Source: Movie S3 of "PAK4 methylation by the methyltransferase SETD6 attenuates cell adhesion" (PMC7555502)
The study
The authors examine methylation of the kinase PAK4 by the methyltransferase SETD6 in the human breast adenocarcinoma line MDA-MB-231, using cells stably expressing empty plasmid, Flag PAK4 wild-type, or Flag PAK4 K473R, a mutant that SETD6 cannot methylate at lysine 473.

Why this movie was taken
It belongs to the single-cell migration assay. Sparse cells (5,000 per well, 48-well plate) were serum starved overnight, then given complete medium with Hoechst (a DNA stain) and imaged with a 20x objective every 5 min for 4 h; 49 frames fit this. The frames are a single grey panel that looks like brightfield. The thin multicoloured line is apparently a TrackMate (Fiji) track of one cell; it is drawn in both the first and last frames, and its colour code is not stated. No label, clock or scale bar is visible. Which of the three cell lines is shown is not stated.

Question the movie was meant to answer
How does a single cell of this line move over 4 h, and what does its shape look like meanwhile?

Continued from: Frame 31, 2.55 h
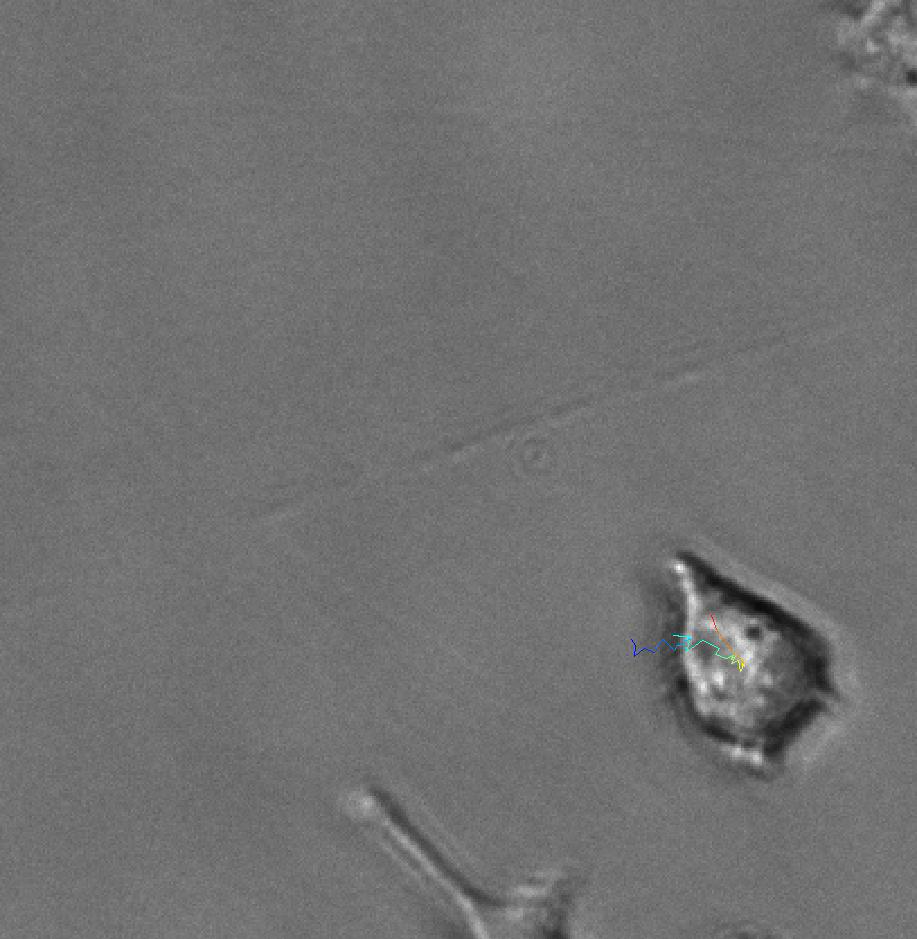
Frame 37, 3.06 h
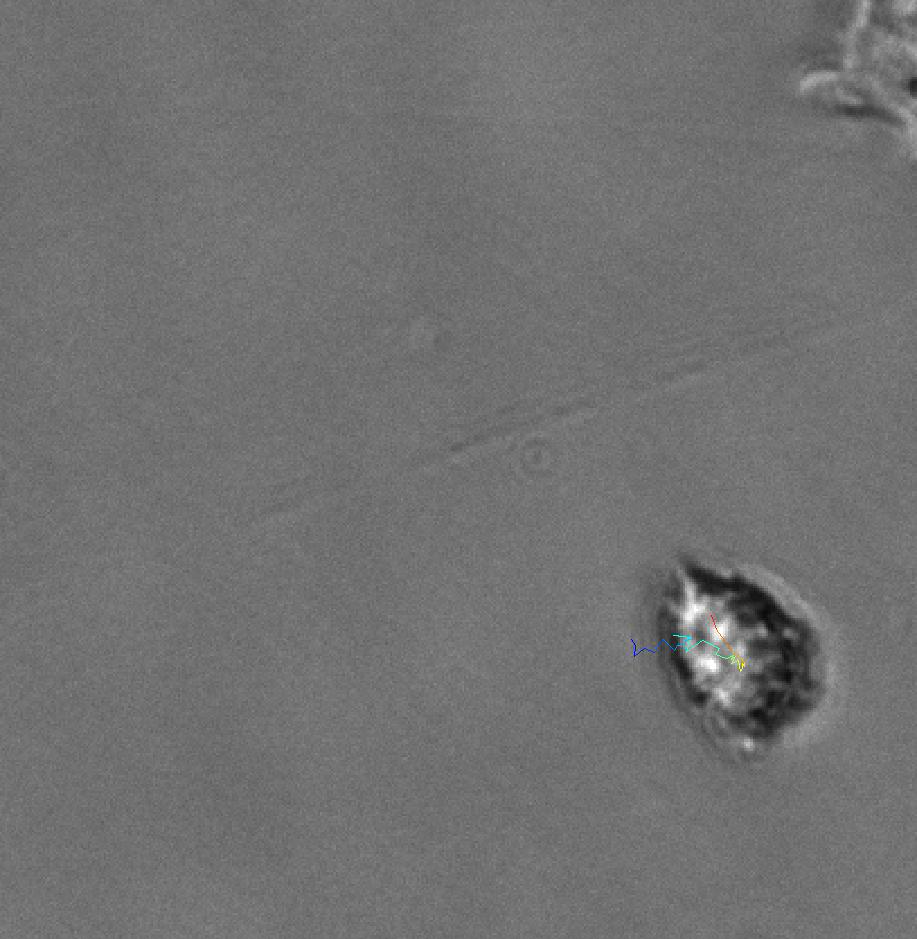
The cell is continuing to contract into a stubby oval and has no identifiable front. The track-side spike persists to about 2.72 h, then is absorbed, while the lower knobs merge into a single stub that largely withdraws by 3.06 h. The top point stays in place, supporting a surviving adhesion there, but it becomes stubbier.

The retraction is now on the track side and below. From 2.81 h the formerly straight edge running from the top point turns lumpy and convex: its far corner draws in, while its upper part bulges only slightly. Loss of the opposite anchor would relax an edge held taut between two adhesions; cortical contraction could then push out small blebs, though actin-driven ruffles would look similar here. The bright granular region shrinks toward the other side behind a dark, mottled margin, suggesting thickening or a focus shift. The presumed vacuole is no longer distinct.

The background is steady, and the footprint falls by about an eighth. The centre shifts by some 6% of the cell's width back toward the held top point, almost all of it after 2.98 h, undoing the slight advance before it. This fits contraction toward the remaining anchor rather than crawling. Meanwhile, the lower neighbour rapidly withdraws its long process and the upper one spreads a new, broad protrusion, so the neighbours are not acting in step.

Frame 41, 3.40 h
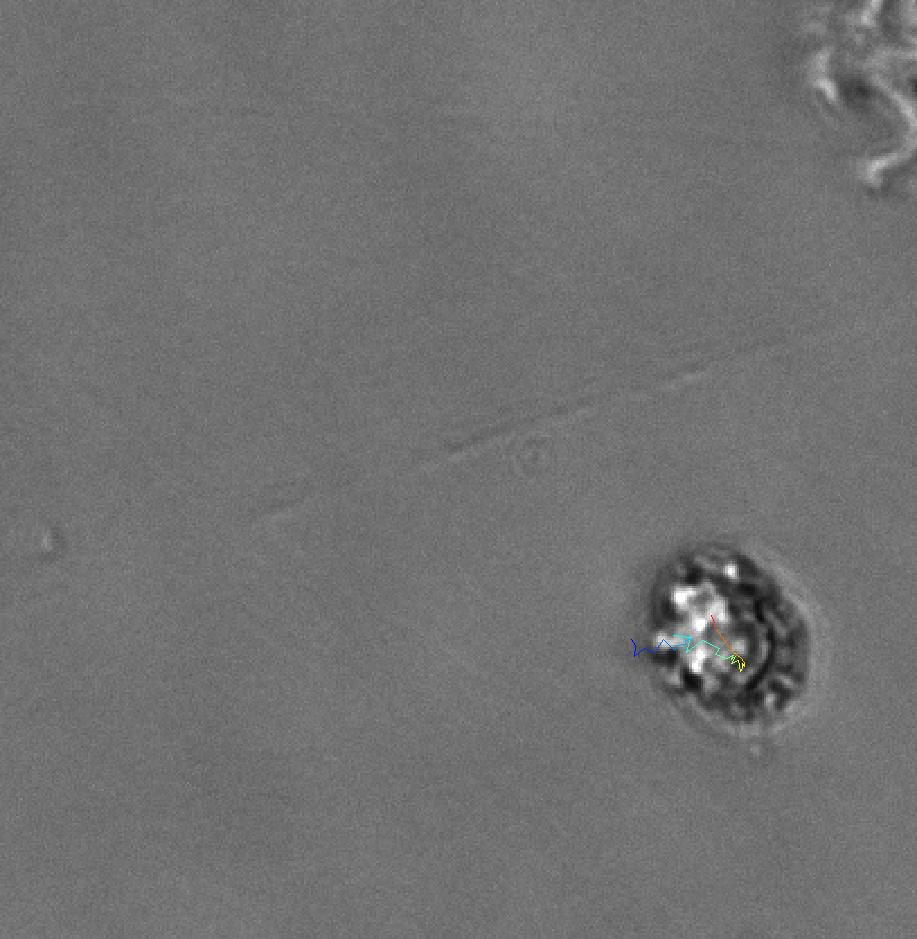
The cell is rounding up, having given up its last obvious anchor. The top point persists at 3.15 h but is gone by 3.23 h, so the adhesion I inferred there probably released and let the cortex pull that corner in. Small bright knobs then dot the top, rear and lower margins, changing position between frames. They favour blebs, where cortical pressure pushes out poorly supported membrane, over the ruffles I left open, though actin-rich microprojections remain possible. Some MDA-MB-231 cells are known to bleb spontaneously in ordinary culture, each bleb expanding within about 30 s and retracting within about 2 min (PMC9016622), so frames five minutes apart would catch different blebs each time.

By 3.40 h the lower end has drawn up and the outline is nearly circular, although the footprint hardly shrinks further. A dark arc inside may be the nuclear boundary or a membrane fold. The cell's centre shifts up and rearward by about 8% of its width with the background steady; because the lower end draws in at the same time, this is probably recoil more than crawling. Mitotic rounding, stress or early apoptosis, and reversible contraction all fit; visible DNA would help separate them. The upper neighbour withdraws one protrusion, then extends a curved one, so it remains spread and active.

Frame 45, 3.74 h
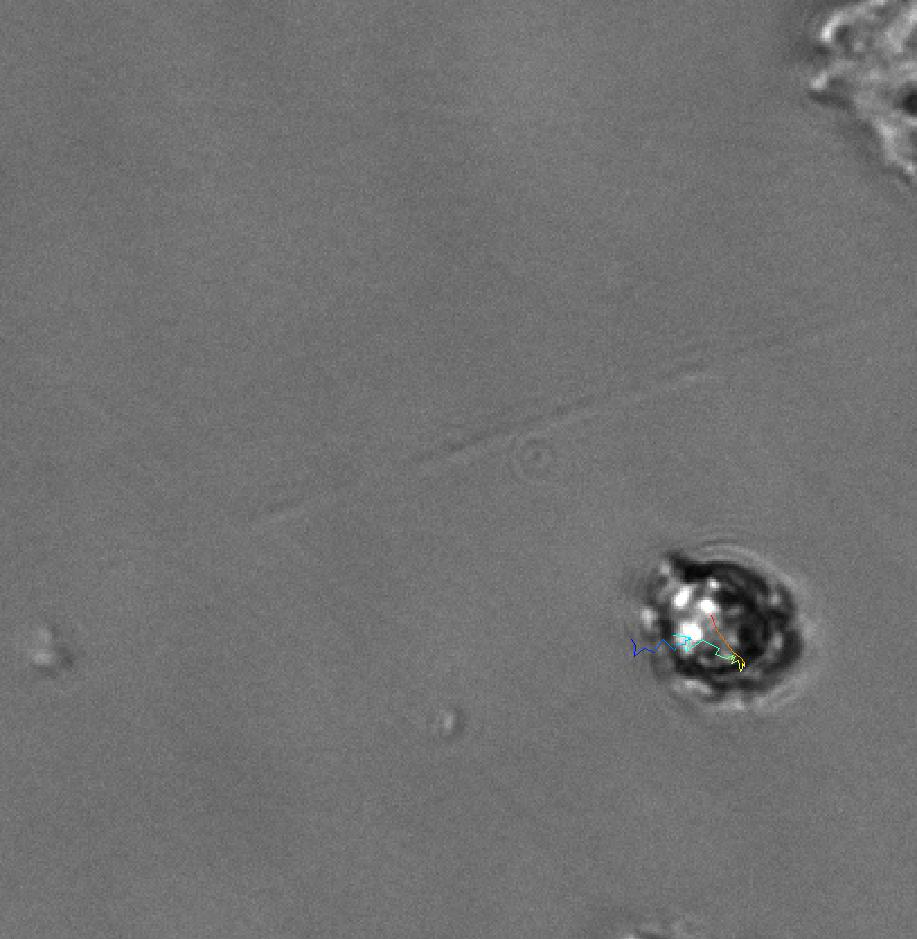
The cell is completing its rounding and now shows a lopsided surface: one side is smooth and compact, while the former rear is lobed. The lower margin draws up, most clearly by 3.57 h, and its faint spike is lost, as expected when a contracting cortex pulls in a weakly attached end. The upper margin stays nearly fixed and a pointed corner forms there from 3.57 h, perhaps held by a residual adhesion, so detachment may be incomplete.

At 3.66 h the rear margin pushes out blunt lobes, which are partly drawn in by 3.74 h. This favours blebbing, with pressure lifting membrane from weakened cortex, though five-minute sampling is too coarse to follow a bleb cycle.

The inner dark arc persists in altered form, favouring a stable boundary over a passing fold. No division furrow or separating fragments appear, so neither mitosis nor apoptosis is established. The body's upward shift matches the track's last leg, which therefore probably records recoil rather than crawling. The upper neighbour broadens its margin, arguing against a uniform collapse.

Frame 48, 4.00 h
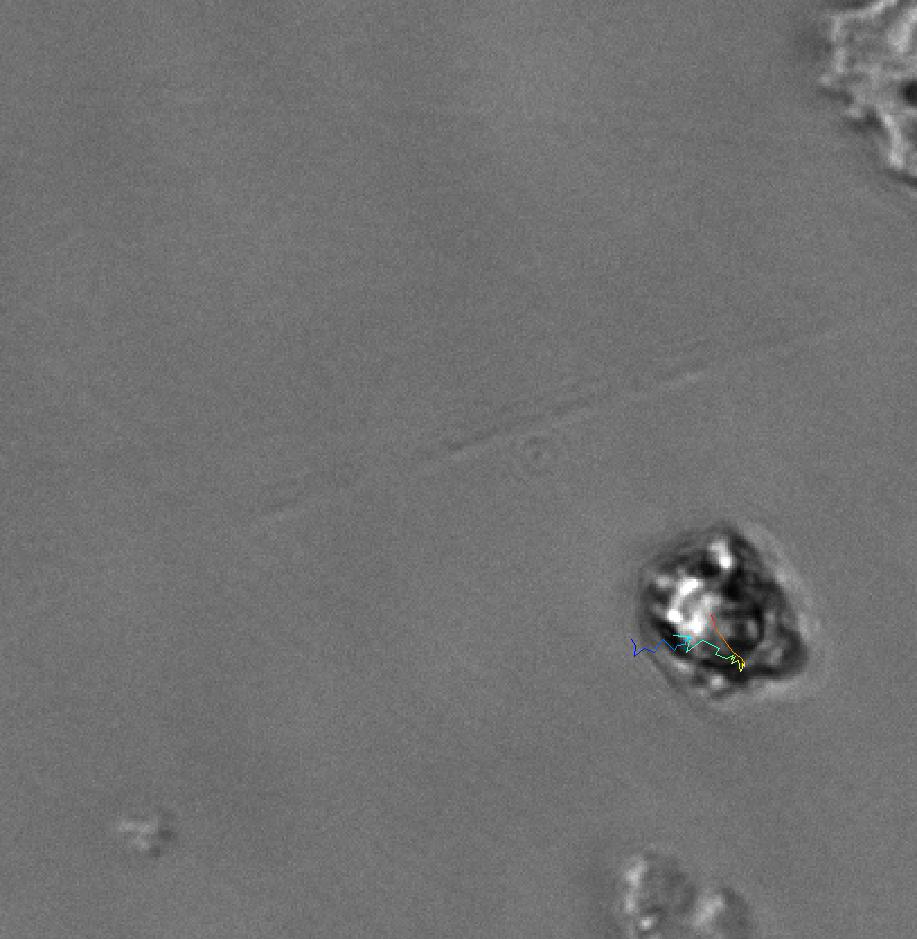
The cell is starting to re-spread, so the rounding looks like a reversible contraction. Two rear lobes swell into distinct spheres at 3.83 h and are absorbed by 3.91 h, strengthening the case for blebs that a rebuilding actomyosin cortex pulls back in. A thin, straight-edged margin then appears on the lower rear side and a corner on the track side. By 4.00 h the top extends and a blunt lower track-side lobe forms, probably through renewed actin assembly and adhesion. This makes mitotic rounding and apoptosis less likely, without excluding stress. Below, a neighbour pushes a ruffled process into view from 3.74 h, but it stays well apart.

The top now advances beyond background drift, so new protrusion as well as recoil may contribute to the track's final leg. The track ends over the cell body, and its ends lie a little under half a rounded-cell diameter apart, but the sideways part of that distance matches the stage drift. Relative to marks on the dish, the cell's centre finishes only about 15% of its rounded diameter from where it began. Over four hours this cell remodelled extensively but held no front, so it travelled little; without its genotype, that cannot be attributed to PAK4 methylation.

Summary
A crawling cell must couple actin-driven protrusion, integrin adhesion and actomyosin contraction along one axis. This lone MDA-MB-231 cell repeatedly began that process but did not sustain it. It started spiky and unpolarised (0.00 h), then dropped corners to become a triangle with a taut side (0.85 h) and stretched a pointed arm that collapsed by 1.53 h, when the cell recoiled by nearly a tenth of its width away from it. It lost its left tether by 1.62 h and re-spread between several corners, with inward-curving edges (1.70 h). A second arm, clear at 2.04 h, was reduced to spikes by 2.30 h. The cell then drew in first its rear (2.55 h) and next its track side, losing about a fifth of its footprint between 2.04 and 3.06 h. It lost its top point by 3.23 h and became nearly circular at 3.40 h. Bleb-like lobes appeared and were absorbed between 3.66 and 3.91 h, and by 4.00 h it was re-spreading into blunt corners. Adhesions probably failed before contraction could turn protrusion into forward movement, but neither adhesion nor myosin was labelled.

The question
This movie answers partly. The cell changes shape extensively but travels little, moving from spiky to triangular, multi-cornered, oval, round and partly re-spread (0.00, 0.85, 1.70, 3.06, 3.40 and 4.00 h). The track's ends lie a little under half a rounded-cell diameter apart, but most of that is not crawling: marks on the dish drift the same way until about 2.1 h, accounting for roughly four-fifths of the track's long first leg. With the drift removed, the centre ends about 15% of a rounded-cell diameter from its start. The final leg, with the background steady, shows real displacement from recoil and perhaps new protrusion. One cell of unstated genotype, without a scale, cannot give a reliable speed or reveal what PAK4 methylation does.

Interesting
1. The cell rounds, probably blebs and starts re-spreading (3.23–4.00 h). Some MDA-MB-231 cells bleb spontaneously, and thrombin increases this without killing them (PMC9016622), so this could be a reversible contractile state, perhaps driven by Rho–ROCK. I am fairly confident of the shape cycle, but not its cause. ROCK inhibition, a myosin reporter, imaging every few seconds and the Hoechst channel would test this and help exclude mitosis or apoptosis.

2. Arms seldom become a stable front: the pointed arm of 0.77–1.45 h withdraws, and its successor near 2.04 h shrinks to spikes as the margin beside it fills out. Adhesions may fail to mature, which PAK4 could plausibly influence. I am confident that neither arm led the cell, but the cause is a guess. Paxillin and actin reporters, with arm lifetimes compared across the three lines, would test it.

3. In four of the study's five other movies, the tracked cell's path has ends roughly six to eight times farther apart in the image, and long processes are common; one other cell stays as compact and slow as this one. The slow pair may share a genotype or a poorly attached, thick state. My confidence in the contrast is good but in its cause low, because lines, scales and drift in those movies are not given. Drift-corrected tracks of many cells per line, scored for footprint and arm number, would test it. The bright and dark sides of this cell should not be read as internal polarity, since the other slow cell is shaded the same way.

